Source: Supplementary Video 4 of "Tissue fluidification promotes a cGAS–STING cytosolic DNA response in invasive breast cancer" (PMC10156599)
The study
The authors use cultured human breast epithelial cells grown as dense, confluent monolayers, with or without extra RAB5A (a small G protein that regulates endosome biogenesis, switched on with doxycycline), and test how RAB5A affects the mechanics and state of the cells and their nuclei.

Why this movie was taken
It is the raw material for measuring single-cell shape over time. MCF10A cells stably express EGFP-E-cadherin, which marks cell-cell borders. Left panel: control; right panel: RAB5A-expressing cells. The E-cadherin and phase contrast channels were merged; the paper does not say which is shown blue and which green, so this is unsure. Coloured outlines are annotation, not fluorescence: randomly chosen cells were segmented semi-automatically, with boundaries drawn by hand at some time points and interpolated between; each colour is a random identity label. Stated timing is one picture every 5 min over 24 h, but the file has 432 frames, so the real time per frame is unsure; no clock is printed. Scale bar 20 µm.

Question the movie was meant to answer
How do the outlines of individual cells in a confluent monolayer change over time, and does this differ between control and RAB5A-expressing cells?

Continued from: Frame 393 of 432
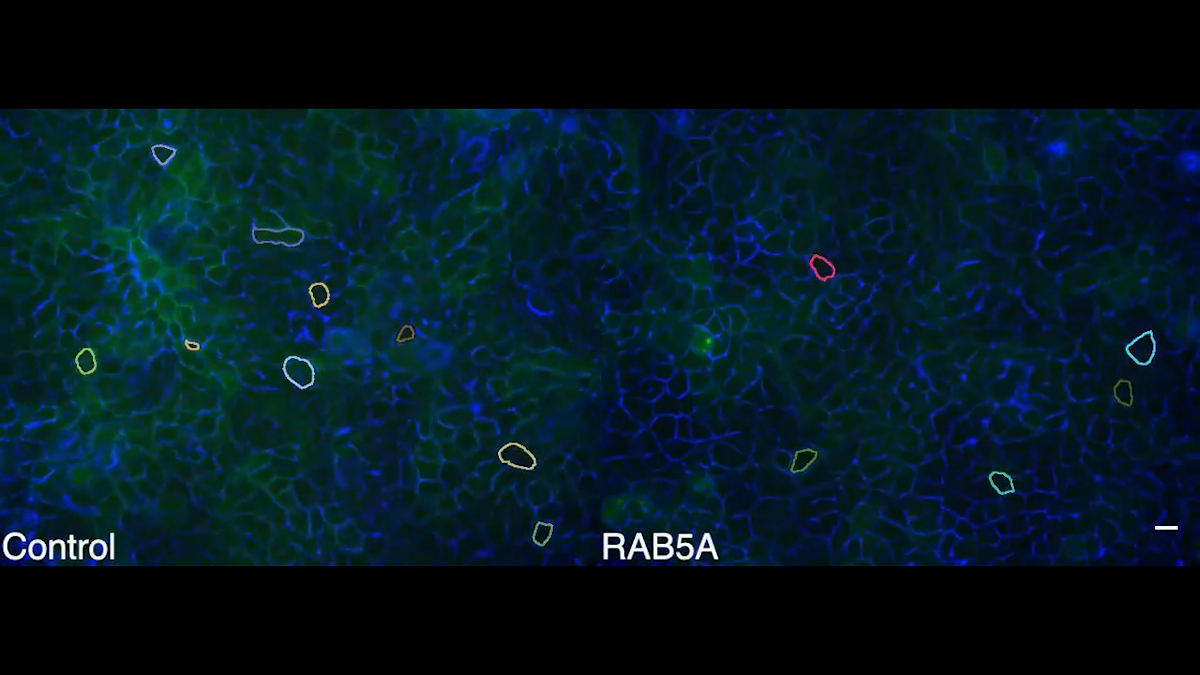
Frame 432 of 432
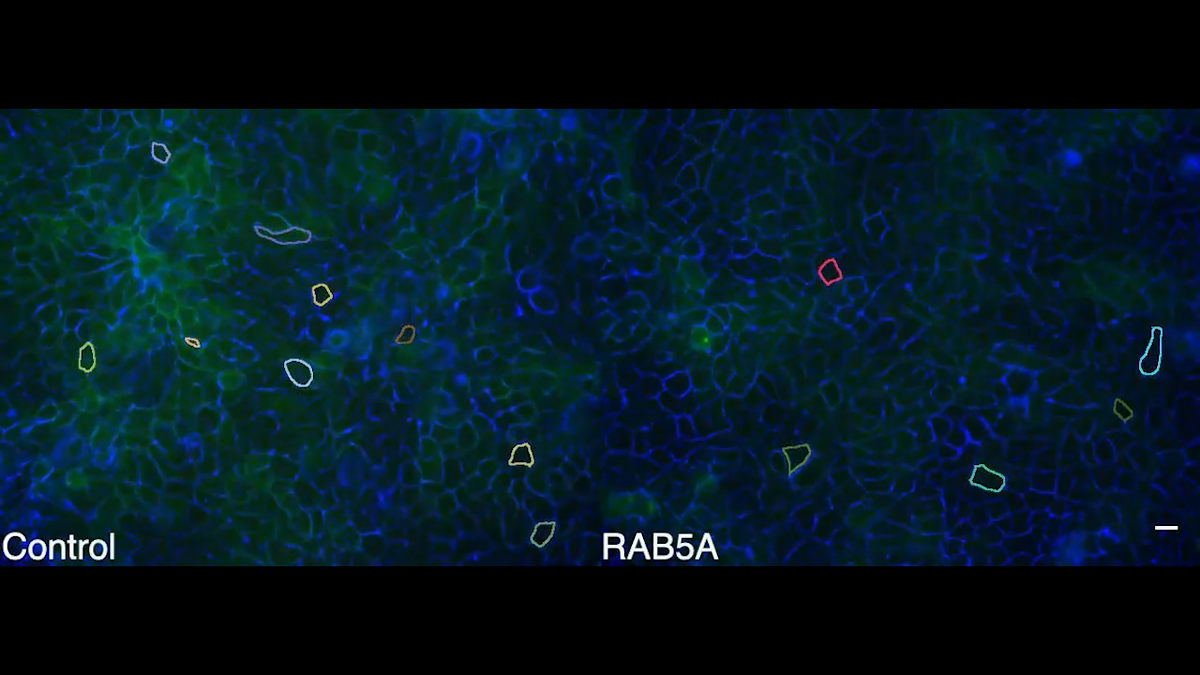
The far-side RAB5A pair stops moving as a unit. The leader edges outward by about a third of a cell width and steadily narrows into an upright teardrop, then late on draws its upper end into a neck. Its neighbour turns back down by over half a cell width and shrinks. Opposing pulls or lateral squeezing could stretch the leader this way, and the shared traction suggested earlier was evidently brief. A lower RAB5A cell moves inward, enlarges and turns lateral, another pulls out a downward point late, and the central oblique cell compacts into a near-square.

Flow across this sheet has faded. Its junctional network now shifts at only about 3 µm/h, against about 12 µm/h over the first quarter of the movie, if the 24 h timing holds. Crowding, maturing junctions or a fading response to RAB5A induction could slow it, and none is measured here.

Control cells stay caged, but the large lower one becomes indented, trades a hooked corner for one on its other side and loses about a fifth of its outlined area, through contraction or neighbour pressure. A further drop in the last picture comes with steps in other control outlines over unchanged borders, so it is probably tracing. The stretched strip persists and bends.

Every outline persists. Across the movie, both sheets deform reversibly. The clearer RAB5A difference is cell travel in short-lived, shifting local flows that weaken with time; these last few outlines cannot by themselves settle a shape difference.

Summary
In both confluent MCF10A sheets, E-cadherin junctions couple neighbours, so a cell's outline probably reflects cortical tension, adhesion and local pulling or crowding. Every second picture is shown twice, so 432 frames hold 288 pictures, which fits 24 h at 5 min and gives about 3.3 min per frame.

Control cells stay largely caged: survivors end within about one and a half cell widths of their start, yet they round, indent and stretch, and one unsampled cell very probably divides near frames 150–166. RAB5A cells travel further, in regional flows whose direction keeps changing. Far-side cells sweep down by frame 51 (about 2.8 h), reverse inward and upward by 99, seem to swirl loosely around 117–132, move down again by 203 and stream outward by 255. After that, flow weakens and becomes local. The junctional network moves at about 12 µm/h in the first quarter and 3 µm/h at the end; control falls from about 3 to 1.5 µm/h. Meanwhile RAB5A cells elongate, round, pinch and reopen. In other work, RAB5A induction makes otherwise jammed breast carcinoma sheets stream (PMC12442610); neither trafficking nor traction is measured here.

The control glow at frames 97–98 is one acquisition, and the flip at 391–392 is one earlier picture out of place. Control outlines also misstep at 132 and 432, and two outlines pull away from their borders near 99–112.

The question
Outlines fluctuate in both sheets, often reversibly. In RAB5A, one far-side cell is compact at frame 203, broadly oval at 307 and a narrow teardrop at 432. In control, one cell narrows from a polygon (frame 1) to a spindle (307) and a bent strip (432) almost in place. Travel differs most: over 30 min, sampled RAB5A cells move about three to five times as far as control cells. Their shapes also change faster, with changes in elongation and in outlined area about twice those of control in early, middle and late thirds. This supports greater shape fluctuation with RAB5A in this pair of fields, but not as a firm estimate: outlines are partly interpolated, perhaps more sparsely in control, and they fall from roughly 30 per sheet to nine (control) and five (RAB5A), so late comparisons favour trackable cells.

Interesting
1. Control borders, polygonal at frame 1, converge radially on a bright focus in the upper sheet by frame 307 and still do at 432. This could be a multicellular rosette around an extruding cell, or contraction or multilayering. I am moderately sure of the pattern, unsure of its cause. Confocal z-stacks with myosin and cleaved-caspase-3 markers would test it.

2. The control strip cell elongates progressively without travelling, so strong deformation does not need RAB5A or flow. Its final lengthening, around frames 367–378, follows the loss of bright rounded bodies at its tip, so it may be spreading into or being pulled toward space left by lost neighbours. I am fairly sure of the shape and order, less of the cause. Nuclear and death markers would identify the bodies, and laser-cutting its end junctions would test for tension.

3. Several RAB5A cells shrink and re-expand in outlined area, as between frames 282 and 307. Cells may trade width for height, possibly deforming nuclei. Confidence is low to moderate, because segmentation could exaggerate this. Three-dimensional imaging with volume and nuclear labels, with and without myosin inhibition, would separate volume change from height change and contraction from passive squeezing.

